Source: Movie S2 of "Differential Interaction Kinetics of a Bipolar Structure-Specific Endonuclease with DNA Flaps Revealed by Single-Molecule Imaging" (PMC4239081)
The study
The authors fix synthetic flap DNA (double-stranded DNA with a single-stranded overhang) to a coverslip and use total internal reflection fluorescence (TIRF) microscopy to follow single NucS molecules from Pyrococcus abyssi on it. There are no cells; everything is purified and in vitro.

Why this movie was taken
It belongs to the controls for surface preparation, done before NucS is added. The glass is coated with biotinylated BSA and a casein blocking reagent, then streptavidin. Biotinylated DNA carrying the green dye Alexa 488 (10 µl at 10 nM) is injected into about 0.5 ml of buffer above it. The grey signal is Alexa 488 fluorescence near the glass. Single panel, 199 frames, no printed clock or scale bar. The usual exposure was 100 ms and the full camera field about 80 µm wide; this movie's frame interval and pixel size are not stated, nor is the frame of injection or whether a rinse is included.

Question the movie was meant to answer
Does labelled DNA attach to this coated surface, and how does the signal change over time?

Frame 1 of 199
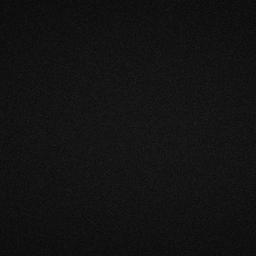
The system is a layered protein surface built to catch DNA. Biotinylated BSA adsorbs to the glass, casein covers the remaining sticky sites, and streptavidin, a tetramer with four biotin pockets, docks on the BSA-linked biotin with some pockets still open. Biotinylated DNA that diffuses down to the surface should be captured there; from other work, the streptavidin-biotin bond is effectively permanent over minutes to hours. Only the DNA carries Alexa 488, so the protein layers stay dark. TIRF excites roughly the first 100–200 nm of solution: a tethered DNA should appear as a fixed spot, whereas a freely diffusing one would cross within milliseconds and add only faint haze at the usual 100 ms exposure. Fully mixed, the injected DNA would reach about 0.2 nM, so accumulation depends on its delivery to the glass. The movie asks whether DNA attaches and whether its signal then persists or fades.

At present the surface holds no detectable labelled DNA. The field is nearly black, and brightening reveals only a weak, broad background without convincing spots; the blocky texture is compression and could hide very faint single dyes. Probably DNA has not been injected or has not yet reached the glass. This also suggests that the coating adds little fluorescence of its own.

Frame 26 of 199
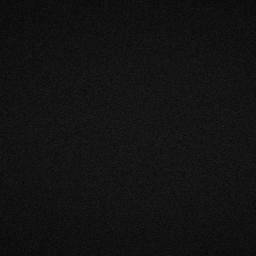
The coated surface still holds no lasting, detectable population of labelled DNA. No spot stays in one place through to frame 26, and the weak, broad background is flat throughout. Isolated flashes at frames 18 and 25, at unrelated sites, each last a single frame. They could be stray fluorophores that touched the surface briefly or bleached quickly, so I would not count them as capture.

Streptavidin-held DNA should add up as fixed spots, and free DNA arriving in quantity should raise the haze. Neither happens, so the DNA has probably not yet been injected or has not reached the imaged patch. Slow capture of very few molecules, too dim to survive compression, remains possible. The steady background makes this stretch a useful baseline: any later rise would have to stand out against it.

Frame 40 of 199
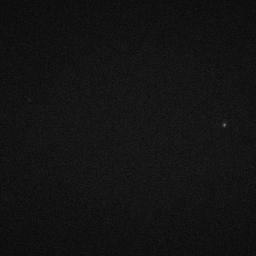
The first signs of injected DNA have reached the glass. The diffuse haze, flat until frame 26, begins a small, steady rise at about frame 27, following the shape of the illumination, so it is fluorescence. Even fully mixed at 0.2 nM, the lit layer over an 80 µm field would hold only about a tenth of a free DNA molecule at a time. The rise therefore probably comes from DNA deeper in solution lit by stray light, or from a still concentrated plume.

The first clear particle appears abruptly at frame 39 and is still at its site at frame 40, joined by a much dimmer one far across the field. A freely diffusing DNA would smear into haze rather than form a compact spot. The bright one is probably DNA captured by streptavidin or touching down briefly, perhaps carrying several dyes, though a fluorescent contaminant would look the same. Two frames cannot prove binding: the faint points at frames 27–28 were gone by 29.

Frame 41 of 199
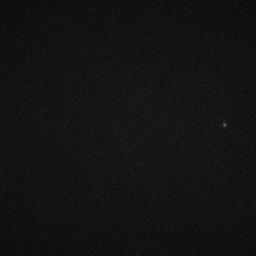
The brighter particle is now held at the glass, not merely passing by. It sits in the same place for a third frame, with no measurable shift and similar brightness to frame 40. Short DNA free in water would probably wander several micrometres within a single 100 ms exposure, and would leave the thin lit layer far sooner, so something is restraining this particle. That fits a biotin end caught by streptavidin, with its Alexa 488 not yet bleached. Non-specific sticking to the protein coat, or a stuck fluorescent contaminant, would look the same, and three frames are too few to show that the attachment lasts.

The much dimmer spot across the field is not discernible now, but it was barely visible before, so its loss cannot be assigned to release or bleaching. No other clear spots have joined, though a faint signal is just emerging at the field's edge. The haze stays slightly above its early baseline, so DNA is probably near the glass while few molecules are being caught.

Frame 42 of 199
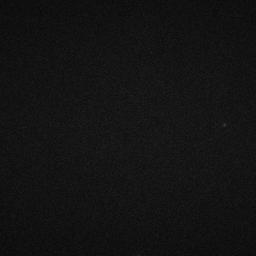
The held particle is losing signal without leaving its site. It remains in exactly the same place for a fourth frame, which strengthens the case for attachment, but it is now much dimmer, while the surrounding background is about the same, so the drop belongs to the particle and not to the illumination.

If it carries several dyes, some have probably bleached or gone briefly dark, and the rest should hold a lower, steady level. If it carries one Alexa 488, the dye may have bleached, or the DNA let go, partway through the exposure, and the spot should vanish next. A loosely held particle lifting slightly in the steeply decaying TIRF light would also dim in place. Rupture of the streptavidin-biotin bond is the least likely cause: its measured off-rate is only about 2 per million per second (PMC6394990).

A very faint point at the field's edge may be a second particle. The haze remains slightly raised, so labelled DNA is probably present in solution but is rarely caught.

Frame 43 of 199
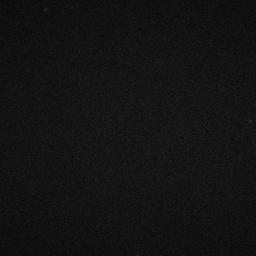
The first held particle has stopped signalling after four frames, while others are reaching the glass. Its site is now at background level, so the lower, steady level expected if several dyes had survived did not appear. The dimming in frame 42 fits a single Alexa 488 bleaching, or the particle leaving, partway through that exposure. Loss of the last few dyes or a dark blink remains possible, and a bleached DNA could still be tethered there unseen.

Two compact particles have appeared at new sites, one far across the field and one nearer the lost particle, along with a fainter candidate. The nearer one could be the first particle released and caught again, but an independent arrival explains it as easily. The faint particle at the field's edge is still at nearly the same place, which supports brief retention.

Arrivals are probably becoming more frequent, as expected if injected DNA is reaching the surface. The haze, still slightly above its early level, agrees, but counts are tiny and lasting capture is not yet shown.

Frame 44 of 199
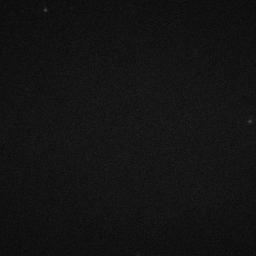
Two particles that reached the glass in frame 43 are now being held there. Both sit in the same places as before, with no measurable shift, and both look brighter while the background around them does not. Each may have landed partway through the previous exposure, so that only now does its dye signal for a full one; settling deeper into the steeply decaying TIRF light, or video compression lagging behind a sudden arrival, could give the same rise.

Staying put fits biotinylated DNA caught by streptavidin, but non-specific sticking to the protein coat would look identical. The first particle lasted four frames, so survival beyond that will be more telling.

The faint particle at the field's edge is barely discernible at its old site, and the weaker candidate from frame 43 is no longer evident, so I would not count it as capture. The centre of the field remains empty: DNA is probably being caught one particle at a time, even though the slight rise in haze since frame 27 suggests more of it in solution.

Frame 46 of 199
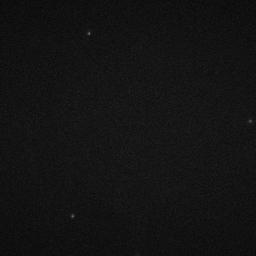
Labelled particles are now turning over on the surface, with some losing their signal as others arrive. Of the two held in frame 44, one dims in place at frame 45 and is gone at frame 46, after about three frames, a little sooner than the first. Its neighbours do not fade with it, so the cause is local: probably bleaching of its Alexa 488, or release. The other stays put through a fourth frame at similar brightness, without the dimming that the first particle showed by its fourth frame, as tethered DNA should.

A new particle appears at frame 45 and brightens at the same site in frame 46, probably because it landed partway through an exposure. Because it appears as the fading one dims, a hop mid-exposure is possible, but the distance makes a separate arrival likelier. Another particle lands elsewhere at frame 46, too recently to judge retention.

With three clear particles, DNA is probably still being caught singly, while the haze stays slightly above its early level. Short signal lifetimes would make the visible count underestimate what is attached.

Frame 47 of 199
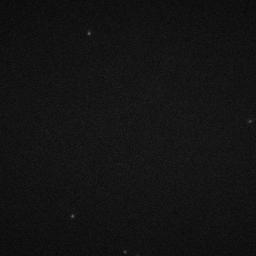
Arrivals outpaced losses over this interval, so the glass now holds four clear particles. All three from frame 46 remain at the same sites. The oldest of them is in its fifth frame, already outlasting the two that vanished after four and three, while the frame 45 arrival reaches its third and the frame 46 arrival its second. Staying put this long is what streptavidin-held DNA should do until its Alexa 488 bleaches, though non-specific sticking is still not excluded. The spread in signal lifetimes is also what random bleaching or release would give, so three or four frames should not be read as a fixed limit.

A fourth particle has landed near the field's edge. Close by, a partly cut-off faint one has signalled at about the same place since frame 41, so it was probably retained longest of all.

The central region remains empty. DNA is probably still caught one molecule or small cluster at a time, the haze stays slightly raised, and one frame without a loss does not yet show net accumulation.

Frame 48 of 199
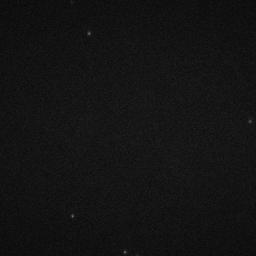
The surface kept every clear particle it held, a second interval in a row without a loss. All four remain at the same sites with similar brightness. The oldest is now in its sixth frame and the frame 47 arrival in its second, so that one was retained too rather than just touching down. Retention at separate sites is what streptavidin-caught DNA should show while its Alexa 488 survives, but non-specific sticking to the protein coat would look the same.

A faint new candidate has appeared at the field's opposite edge, too dim and too recent to count as capture. The partly cut-off particle at the other edge is barely visible.

The centre is still empty, although its background is slightly brighter, so weak excitation there is an unlikely reason. With so few particles, chance or uneven delivery could explain it. The haze has crept up steadily since frame 27, so DNA is probably reaching the chamber while capture still proceeds singly, with the first hint of net accumulation.

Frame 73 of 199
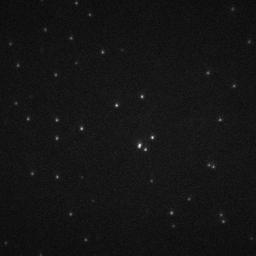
The coated glass is now accumulating labelled DNA: arrivals clearly outpace losses. Counting dim ones, about six particles at frame 48 become 16 by frame 56. The count stalls to frame 61, jumps to 35 by frame 65, and ends at about 45. That unevenness probably reflects patchy mixing of the injected DNA.

Retention is also firmer. One particle stays at the same site from frame 52 to 73, and several others from frame 56 or 61, as expected of streptavidin-held DNA, though non-specific sticking remains possible. Turnover continues beneath the gain: all four clear particles from frame 48 are gone. One dropped at frame 50 to about 40% of its brightness and held there, at the same site, to frame 66, so that loss began in the dye, by bleaching of one of several or a dim state, while the particle stayed attached.

The centre has filled too, so its earlier emptiness was probably chance or delivery. There, a long-held particle became brighter and elongated at frame 72, probably because a second landed almost beside it. The haze keeps rising slowly alongside, as more labelled DNA gathers in or near the lit layer.

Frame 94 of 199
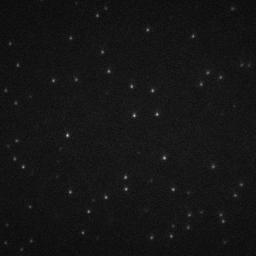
The surface is still gaining visible labelled DNA, but more slowly, because rapid loss of signal offsets much of the capture. The count climbs from about 45 to 67 by frame 83, pausing near frame 77, then changes little. Only 18 of frame 73's 45 particles still shine at frame 94, so most of those now visible are newer arrivals.

The survivors favour bleaching over release. They lie away from the centre, while all six particles nearest it have gone. If the TIRF excitation is strongest centrally, as the brightness there suggests, Alexa 488 should burn out fastest there; release should not depend on position. Numbers are small, so this remains provisional.

The elongated central particle became round again by frame 75 and was gone by frame 82, supporting two neighbouring emitters lost separately. The haze has risen less than in the previous interval. Because some particles are caught and then lost, attached DNA probably exceeds the visible count.

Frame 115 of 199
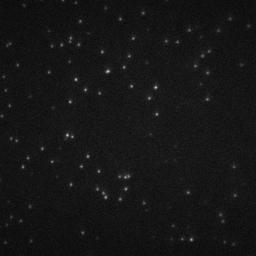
The surface has resumed net capture of labelled DNA: visible particles rise from about 68 to 84 by frame 105 and 111 by frame 115. Arrivals are uneven, filling the side with the long-held bright particle while a broad patch across from it stays sparse and loses several bright signals. Patchy delivery probably contributes, though chance is possible.

Retention is firmer too. Nearly 60% of frame 94's particles still shine at the same sites, compared with 40% over the previous interval of equal length. Several survivors are bright and central, which weakens my earlier argument that faster central bleaching explained the losses.

Signal loss is also not always departure. One particle above the centre dims at frames 99, 105 and 111 but recovers in place each time, probably through blinking of its Alexa 488. Near the centre, a pair held from frame 97 to 108 is gone by 111, so bleaching or release continues. The haze rises only a little, so the growth comes mainly from particles fixed at the glass.

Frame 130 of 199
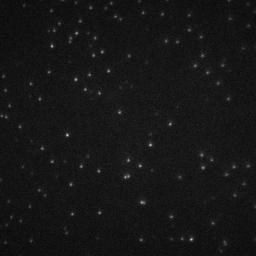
The surface is still gaining visible DNA, though modestly: the count holds at about 107–116 to frame 125, then climbs to roughly 130 as new arrivals overtake losses. Nearly two-thirds of frame 115's particles still shine at their sites. Allowing for the shorter interval, that is about the previous loss rate, so the rise probably reflects faster delivery rather than better retention.

Three particles near the centre at frame 117 show how random the losses are. One is gone by frame 120 and another by 123, while the third holds through 130. Bleaching of single dyes would give such a spread, but so would release.

A long-held bright particle above the centre becomes rounder and dimmer by frame 120, returning to its level before frame 113, as if a neighbour that had joined it went dark. The depleted patch gains a new group by frame 130, so its coating can still hold DNA, favouring chance or uneven delivery as the cause of its sparseness. Nothing suggests saturation.

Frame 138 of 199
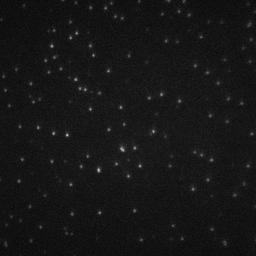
The surface is again capturing labelled DNA clearly faster than its signals are lost: visible particles rise from about 130 to 150 by frame 138, with about 70% of frame 130's still at their sites. Several arrivals settle in the sparse ground at and above the centre, two of them in place from frame 133 onward, so that area can also hold DNA.

Close neighbours help explain the losses. In a tight pair near the centre, one member dims at frame 135 and is nearly gone by 136 while its partner shines on. Below the centre, a particle held since frame 115 had become brighter and elongated at frames 130–131, probably as a second landed beside it; it is rounder by 133, dim at 135 and gone by 136. The long-held bright particle above the centre is a different one and still shines. Such stepwise, in-place loss fits separate dyes bleaching independently, though independent release remains possible.

The opposite also happens: a particle near the centre is joined by another by frame 134, and the doublet persists through 138. The haze changes little, so fixed particles account for most of this gain.

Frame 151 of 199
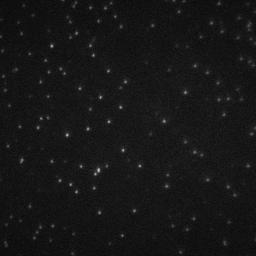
Capture and signal loss are now close to balanced: the surface shows about 150–157 particles, with a little over half of frame 138's shining at their original sites. This is probably a dynamic plateau, since the more emitters there are, the more go dark per frame, until losses match arrivals. Falling DNA supply could contribute, but a filled surface is unlikely: newcomers still settle in open ground, including one held from frame 140 and a pair from 142, below and to one side of the centre.

Dye photophysics explains some of the losses. One particle below the centre drops to about a fifth of its brightness at frames 147–148 and is fully back in the same place at 149, which fits Alexa 488 blinking on DNA that never left. A two-lobed central particle lasts through 148, then shrinks to one compact spot, while its neighbour dims and goes. Bleaching fits, but independent release is not excluded.

Another bright particle gains a close neighbour by 149, kept at 151.

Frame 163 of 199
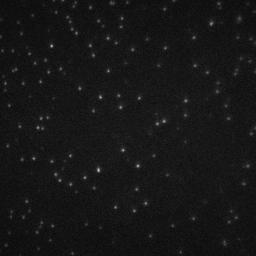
The surface remains at a dynamic plateau in which fresh capture replaces lost signal. It still carries roughly 160 particles, although only about 60% of frame 151's shine at their original sites. Without new DNA, that loss would have left about ninety, so delivery has clearly not stopped and a sharp fall in supply is unlikely to explain the plateau.

Lifetimes remain widely spread. A bright central particle holds through the interval while its close neighbour dims and is gone by frame 163. Another bright one nearby dims at 161 and disappears. Just above the centre, a newcomer seen at 157 is gone by 163. Independent bleaching of Alexa 488 fits, but so does release.

Not every reappearance is blinking: one particle below the centre is gone at 158–159, and at 161 a bright one lies slightly beside its site, probably a separate DNA. A long-held central particle also gains a neighbour at 163. Both show that occupied areas still have capture sites.

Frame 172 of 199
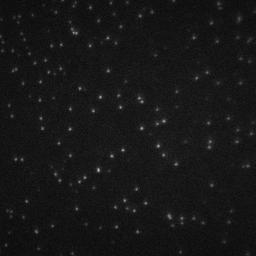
Capture is keeping pace with signal loss, and perhaps running slightly ahead. About two-thirds of frame 163's particles still shine at their sites, close to what the previous interval's loss rate predicts over this shorter gap, so the plateau rests on steady turnover. Counting dim particles, the surface holds about 160–165 at both ends.

New attachments continue beside occupied sites. A particle joins a central pair by frame 165 and remains, dimmer, at 172; just above the centre, a bright particle has a clear close neighbour from 168 onward. Another beside them, seen at 169, is gone by 170, through brief contact, early bleaching or blinking.

Below the centre, a bright particle held since 161 dims in place at 169 and is gone by 170, fitting bleaching, though release is not excluded. Two bright newcomers and a fainter one appear near the centre at 172, too recently to judge retention. Such bursts suggest uneven delivery or chance.

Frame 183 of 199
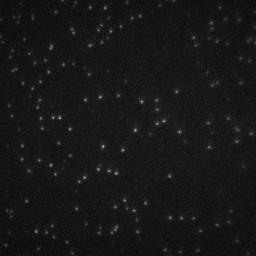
The surface still balances capture against signal loss at roughly 165 particles, with about 65% of frame 172's shining at their sites. Losses are slightly heavier among the bright central particles, of which nearly half are gone, than across the dimmer margins, which lose about a third. If the centre receives stronger excitation, light-driven bleaching of Alexa 488 would give this direction, but the contrast is too small here to separate it from chance.

Near the centre, a faint neighbour appears beside a bright particle at frame 176, both shine at 177, and only the newcomer is clear from 179 onward. Their overlap makes this a separate arrival rather than a hop. Just above, one member of a close pair fades while its partner persists.

Retention varies: two bright central particles from frame 172 are gone by 174, whereas two side-by-side newcomers hold from 179.

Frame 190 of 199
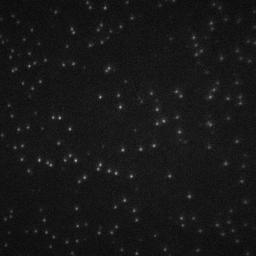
Capture now outpaces signal loss: visible particles rise from about 167 to 188, while about 75% of frame 183's still shine in place. Losses per frame are about what they were before, so the gain mainly reflects more arrivals, some of them lasting.

Fresh DNA is still being held in the central gaps. A particle faint at frame 185 is bright from 186 through 190, another below the centre stays from 187 onward, and one above the centre gains a close neighbour by 188, kept at 190.

Loss is sometimes incomplete. One bright particle near the centre drops between frames 184 and 185 to about a fifth of its brightness, and that weak signal persists at exactly its site through 190. Another, below the centre, dims at 188 and is at a similar weak level from 189. That suggests DNA that stayed attached while its dye entered a dim state or one of several unequal emitters bleached; a coincident faint emitter is possible.

The positional contrast at frame 183 has vanished: all ten bright central particles are retained or nearly so, against about three-quarters elsewhere. So few central particles cannot decide whether bleaching depends on light.

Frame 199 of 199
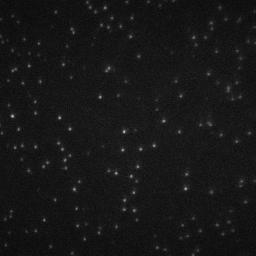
The surface ends the movie still exchanging visible DNA rather than filling up: particles fall slightly, from about 188 to 173, with about 64% of frame 190's still shining in place, so fresh capture replaces most but not all of the lost signal.

Some lost signal clearly comes from the dye. Near the centre, one particle drops to a third at frame 193, is back at the same site for 194–197 and is weak again at 199, which fits Alexa 488 blinking on DNA that stays attached. Just below it, one member of a close pair fades at 196 and is gone at 197 while its partner persists. Bleaching fits, but release cannot be excluded.

Retention is real for others: three particles in a central row last throughout, and a newcomer above them, faint at 191, stays bright from 192.

Overall, labelled DNA attaches singly or in small clusters, with signals lasting from one frame to more than a hundred. Continued arrivals argue against saturation. The study's companion movie of non-specific DNA binding shows only three or four spots at a time, mostly for one or two frames, and no build-up. Specific capture is therefore well supported, though what that control's coating lacked is not stated here.

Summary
The surface is a molecular trap: biotinylated BSA on glass holds streptavidin, whose free pockets should catch biotinylated DNA. TIRF lights only the layer near the glass, so held DNA appears as fixed spots.

For 26 frames the surface and its haze were unchanged. A small, steady rise in haze from about frame 27 probably marks DNA reaching the chamber. The first clear particle appeared at frame 39, stayed at one site for four frames, then went dark. Others arrived singly, and accumulation became clear between frames 48 and 73. Counting dim ones, visible particles rose from about six at frame 48 to 45 at 73, 111 at 115 and 150 at 138, then crept to 160–165 by frames 163–172, peaked near 190 at about frame 191, and ended at 173.

That near-plateau is dynamic. Only about 60–75% of particles survived each 7–12-frame interval after frame 151, yet numbers held, so fresh capture replaced lost signal. Bleaching of Alexa 488 is probably the main loss, with blinking and release as possible contributors.

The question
Does labelled DNA attach? Very probably yes, and mostly specifically. The companion movie of non-specific DNA binding, with a matching starting background, averages three or four spots and never more than seven. Most of those last one or two frames, and nothing accumulates. Here a typical landing lasts about seven frames, some last more than a hundred, and the count rises some fortyfold above the control. Signal climbs steeply to about frame 138 and slowly afterwards, so the surface is not visibly saturated.

Limits remain. The control's exact coating is not stated here, and its haze hardly rises, so an equal DNA dose is not shown. The unknown frame interval prevents real rates. The haze here cannot be assigned to free DNA: fully mixed, the lit layer should hold only about a tenth of a free molecule.

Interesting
Attached DNA may greatly outnumber visible DNA. About 4–5% of signals vanish per frame on the plateau, replaced by about seven lasting arrivals per frame. Roughly 700 landings of three frames or more occurred, against 173 visible at the end. Lasting signals were lost faster nearer the bright centre (4.8% per frame) than at the dim corners (3.2%). Individual intervals were too small to show this, but the pooled trend favours light-driven bleaching. The streptavidin-biotin bond should release only about 2 per million per second (PMC6394990). If bleaching dominates, NucS added later could bind dark DNA and seem to bind bare glass. I am moderately confident. Varying laser power or shuttering the light would help: bleaching scales with exposure, release with time.

Not every loss is complete. Of 99 sharp drops by isolated bright particles, about three-quarters went to background, about a fifth left a weak signal at the same site, commonly 15–25% of the original, and three recovered within ten frames. Almost none of those sites was lit beforehand, so at least these DNAs probably stayed attached. A dim dye state or unequal emitters could explain it. Step analysis, and triplet quenchers or oxygen removal, would test this.

Close pairs and short chains (frames 73, 199) look striking but need no streptavidin-rich patches: neighbours are no more common than random placement gives. The only excess is repeated landing at the same site, which blinking can explain. Mapping labelled streptavidin would check whether any finer pattern exists.

